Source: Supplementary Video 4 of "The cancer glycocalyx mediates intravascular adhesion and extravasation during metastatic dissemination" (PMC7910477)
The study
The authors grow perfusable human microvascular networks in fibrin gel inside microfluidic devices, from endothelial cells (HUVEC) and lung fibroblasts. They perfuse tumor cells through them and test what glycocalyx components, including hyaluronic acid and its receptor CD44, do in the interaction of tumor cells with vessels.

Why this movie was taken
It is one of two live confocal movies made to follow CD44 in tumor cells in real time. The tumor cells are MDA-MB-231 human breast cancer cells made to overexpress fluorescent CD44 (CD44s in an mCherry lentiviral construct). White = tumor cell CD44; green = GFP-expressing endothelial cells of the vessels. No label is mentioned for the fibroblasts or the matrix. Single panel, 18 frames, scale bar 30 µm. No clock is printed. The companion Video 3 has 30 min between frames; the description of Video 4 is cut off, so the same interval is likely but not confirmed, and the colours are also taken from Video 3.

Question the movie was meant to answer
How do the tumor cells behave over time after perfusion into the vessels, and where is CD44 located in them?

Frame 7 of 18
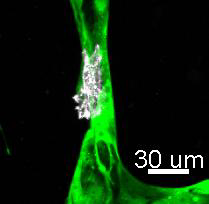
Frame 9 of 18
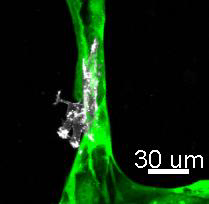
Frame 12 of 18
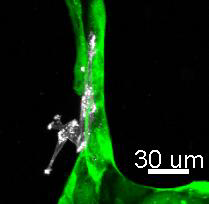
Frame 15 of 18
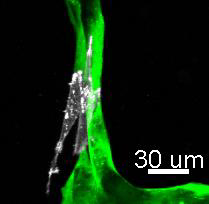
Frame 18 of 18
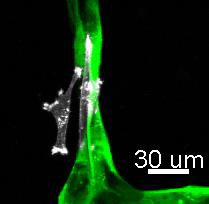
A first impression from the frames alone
The spindle cell may straddle the wall with two legs, or form part of it. Frames: below the arm the cell has two parallel parts. One is a dim CD44-positive foot with no GFP beneath most of it. The other is a pale wedge overlapping the vessel and tapering toward the branch. A GFP-bright line runs between or beside them. The foot ends near the endothelial wall at the branch. Inference: the cell may have stalled halfway, with one leg luminal and one outside, or it may fill a place the endothelium has vacated, as in the mosaic vessels described in some tumors. This would be a third outcome beside staying in the lumen and full exit. Projection of two legs that both lie outside gives the same picture.

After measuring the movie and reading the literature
Two-legged tumor cell beside a narrowing vessel
In one movie, one of two breast cancer cells in a lab-grown capillary ends with a dim leg beside the vessel's green wall and a second part overlapping the vessel; the flat movie cannot show which side of the wall that second part is on.

The deciding test, which side of the endothelium each leg is on, cannot be run: the movie is a flat view with no junction, basement membrane or luminal dye. What follows concerns one cell of two, in one movie.

Both tumor cells begin round inside the vessel outline. As they spread, the largest round CD44 body to the right of the left wall shrinks from 13 px radius in frame 1 to 5 px in frame 8, and the share of CD44 area left of that wall rises from 1% to 59%. One cell then moves into the gel; the other stretches along the vessel.

The first reader's picture is confirmed in 5 of 5 frames (14-18). A dim leg, at least 27 µm long and about 6-7 µm wide, has no endothelial GFP over 80-92% of its area. The same test on the round cells within the vessel outline gives 7-30%, so it can tell the two cases apart. The wedge carries both colours and is real CD44, because equally green vessel nearby has almost none. The bright line between them continues into the branch, inside its outer edge, so it may be a fold or strand and not the wall.

Against a cell wholly outside, 37-46% of the CD44 area still overlies the region right of the left wall in frames 14-18. Against a leg that merely grew beside the wall, the lower third of its place was 54-77% GFP-positive in frames 7-10, while the upper two thirds were 0-18%. That GFP may be the branch's shoulder in projection, or endothelium since withdrawn. Earlier frames cannot be used, because registrations disagree. The GFP outline narrowed from 22 to 13 µm, mostly from the far side; the cause is untested.

I give spreading on the outer face 50%, straddling 27%, part of the wall 18%, and a leg belonging to the other cell 5%. Video 3 has one similar flat GFP-free cell beside the wall, but no clear straddle; Video 2 is too coarse.

The paper draws a half-through cell and a cell held in the basement membrane and shows fixed examples. Elsewhere, mosaic walls and abluminal co-option are shown in cross-section, and incorporation of MDA-MB-231 into endothelium by electron microscopy. All candidate readings are therefore known kinds. The observation is sound, its meaning is open, and the authors' original z-stack could settle it.

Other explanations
1) True straddling, about 27%. For: parts on both sides of a GFP line in 5 of 5 frames; wedge is real CD44; much CD44 remains over the vessel. Against: the line may be a fold or strand; no round body left after frame 8; 5 frames cannot show a stall. 2) Part of the wall (mosaic), about 18%. For: lower third of the foot lies where GFP was in frames 7-10 (54-77%), and the foot fills the contour between upper GFP lobe and branch. Against: upper two thirds do not (0-18%); left edge moved only about 4 px by branch registration; earlier GFP there may be the branch shoulder seen in projection. 3) Foot belongs to the invading cell, about 5%. For: a leg of that cell occupies the place in frames 10-12 and the cells cannot be separated by threshold. Against: by eye the foot stays with the spindle as the other cell draws away in frames 16-18. 4) Bleed-through making the wedge: rejected.

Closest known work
Nearest: PMC10623725 (passages opened), brain-like microvessel with breast cancer spheroids; mosaic vessels in 53% of devices, confirmed in cross-section, and abluminal co-option. Same: both outcomes exist; differs: cancer comes from outside, sides proven. PMC6433661 (passages opened): electron microscopy of MDA-MB-231 incorporated into brain endothelium; same cell line, fixed monolayer. PMC6298998 (passages opened): describes a protrusion outside with the round body still apical in microvascular networks. PMC8331046 (passages opened): MDA-MB-231 enter, leave and crawl along HUVEC cords without lumen. PMC12339728, PMC4822155 (abstract openings only): abluminal migration. Left as new: only a possible lasting straddle of one perfused cell, which is not shown.

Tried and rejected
Bleed-through as source of the wedge: rejected. My first claim that the foot's place was 91-96% GFP-free in frames 2-6: withdrawn, since it rests on one registration and three other patches failed or disagreed. My first claim that vacated endothelium is only a margin effect: narrowed, since the lower third was 54-77% GFP+ in frames 7-10. GFP under the arm: unreadable because green clips. Separating the two tumor cells by threshold: failed. Lumen width: not measurable, only the GFP outline.

